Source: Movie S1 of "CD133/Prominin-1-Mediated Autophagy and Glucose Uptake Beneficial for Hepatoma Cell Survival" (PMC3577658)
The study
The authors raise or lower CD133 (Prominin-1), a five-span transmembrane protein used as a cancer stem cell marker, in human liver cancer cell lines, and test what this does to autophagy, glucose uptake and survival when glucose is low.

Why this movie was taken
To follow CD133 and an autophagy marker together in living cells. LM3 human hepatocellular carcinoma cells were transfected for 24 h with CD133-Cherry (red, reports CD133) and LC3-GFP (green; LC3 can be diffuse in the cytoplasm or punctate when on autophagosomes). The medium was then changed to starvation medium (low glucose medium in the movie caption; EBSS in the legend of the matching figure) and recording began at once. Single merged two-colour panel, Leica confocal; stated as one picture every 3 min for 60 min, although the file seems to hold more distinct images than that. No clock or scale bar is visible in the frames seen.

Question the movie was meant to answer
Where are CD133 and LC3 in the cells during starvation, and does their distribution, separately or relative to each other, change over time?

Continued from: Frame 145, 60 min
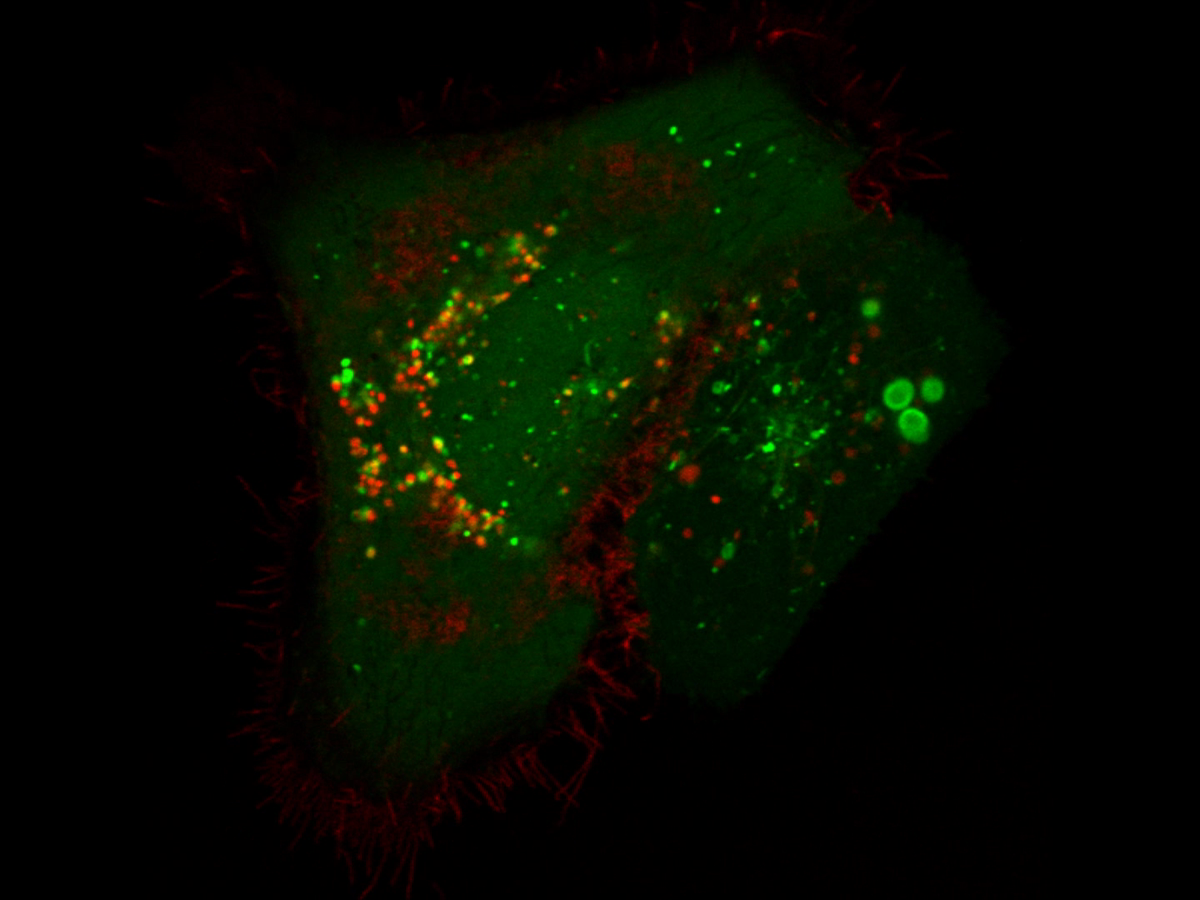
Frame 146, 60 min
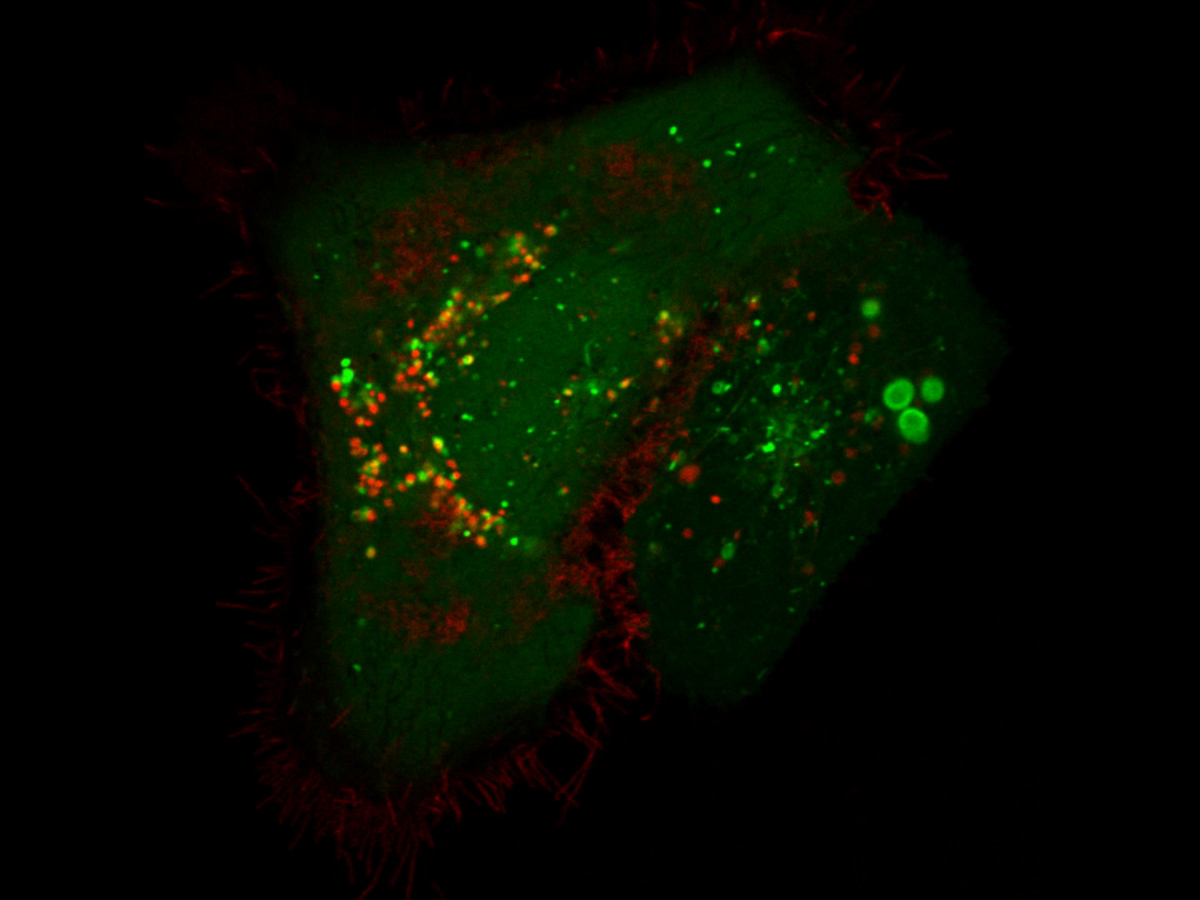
Neither cell changes visibly: every CD133 protrusion, LC3 tubule, rimmed vacuole and mixed vesicle keeps its place and relative brightness. Earlier steps rearranged the LC3 and CD133 vesicles each time, so real cells would hardly hold all of them still at once. This is almost certainly the final image repeated, not a halt in vesicle traffic, and it adds no evidence that the compartments have reached a stable end state.

The reading at one hour therefore stands. CD133 remains both on the surface and in vesicles. It is closely but incompletely associated with LC3 around the larger cell's nucleus, and mostly separate from LC3 in the neighbour. Whether the CD133-dominant vesicles are acidic autolysosomes with quenched GFP is still a guess.

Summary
CD133 occupies surface protrusions and endosomal vesicles, while soluble LC3 joins autophagic membranes. Both are probably moved along microtubules, so their compartments can meet around the nucleus.

At 0 min, the larger LM3 cell already has scattered LC3 and CD133 vesicles, about a fifth to a quarter overlapping, so this precedes measurable starvation. By 19 min the outer arms lose most vesicles of both kinds, which gather around the nucleus. They then repeatedly cluster and loosen, forming a dense, mostly double-labelled arc at 52 min, with more CD133-dominant spots at 60 min. From 19 min, some LC3 puncta without CD133 occupy the outer arm again.

The neighbour has few LC3 puncta at 0 min and never shows CD133 on its free edge. Large LC3 bodies appear by 11 min and look like rimmed vacuoles from 15 min. From 19 min LC3 rods and threads radiate from one centre, longest at 22 and 41 min. CD133 forms its own tubules beside this centre, clearest at 15, 22, 37 to 48 and 60 min. CD133 stays on the larger cell's protrusions throughout. Diffuse cytoplasmic LC3 falls by about half by 11 min, then changes little, through focus, bleaching or membrane recruitment.

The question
The movie answers this partly. CD133 occupies protrusions of the larger cell, the cell contact, vesicles and tubules; LC3 is diffuse, nuclear and on puncta, tubules and vacuoles. Distribution does change: in the larger cell, both vesicle sets go from scattered (0 min) to perinuclear (from 19 min). The double-labelled share is about a quarter until 11 min, roughly a third to two fifths from 15 to 56 min, and a quarter again at 60 min, always above chance but without lasting convergence. In the neighbour, overlap stays low throughout. Surface CD133 persists at 60 min, so complete internalisation is not seen. The CD133 patches brighten and fade with the fringe, so they are probably grazed plasma membrane. Focus shifts, two differing cells, no fed control and only 17 distinct images leave the cause, true fusion and vesicle histories unresolved. In the companion movie, about a fifth of CD133 vesicles overlap LysoTracker early on, so some may reach acidic compartments.

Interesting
First, the neighbour forms LC3 tubules and separate CD133 tubules from one centre. The LC3 tubules could be lysosome reformation, though that was seen after 8 h of starvation in NRK cells (PMC6697732), or LC3 on recycling tubules. The tubules are clear; whether they cycle is not, because the LC3 threads differ between images about 4 min apart and focus shifts. Fast z-stacks with LAMP1, Rab11 and microtubule markers, plus nocodazole or kinesin-1 (KIF5B) knockdown, would test it.

Second, large LC3 vacuoles stay distinct and carry little CD133. They may be swollen autolysosomes, or single membranes directly conjugated to LC3. I am fairly sure that the biggest are rimmed, unsure of their identity. Correlative electron microscopy, and knockout of ATG13 or ATG16L1 with rescue by its WD40-domain mutant, would separate these.

Third, the cell with a CD133 surface pool pairs CD133 with LC3, while its neighbour, without one, hardly does. Expression level, baseline stress or CD133 trafficking could explain this. The difference is clear, but only for two cells. Endogenously tagged proteins, many cells, fed controls and bafilomycin with an acid-stable LC3 tag would test it and reveal quenched autolysosomes.

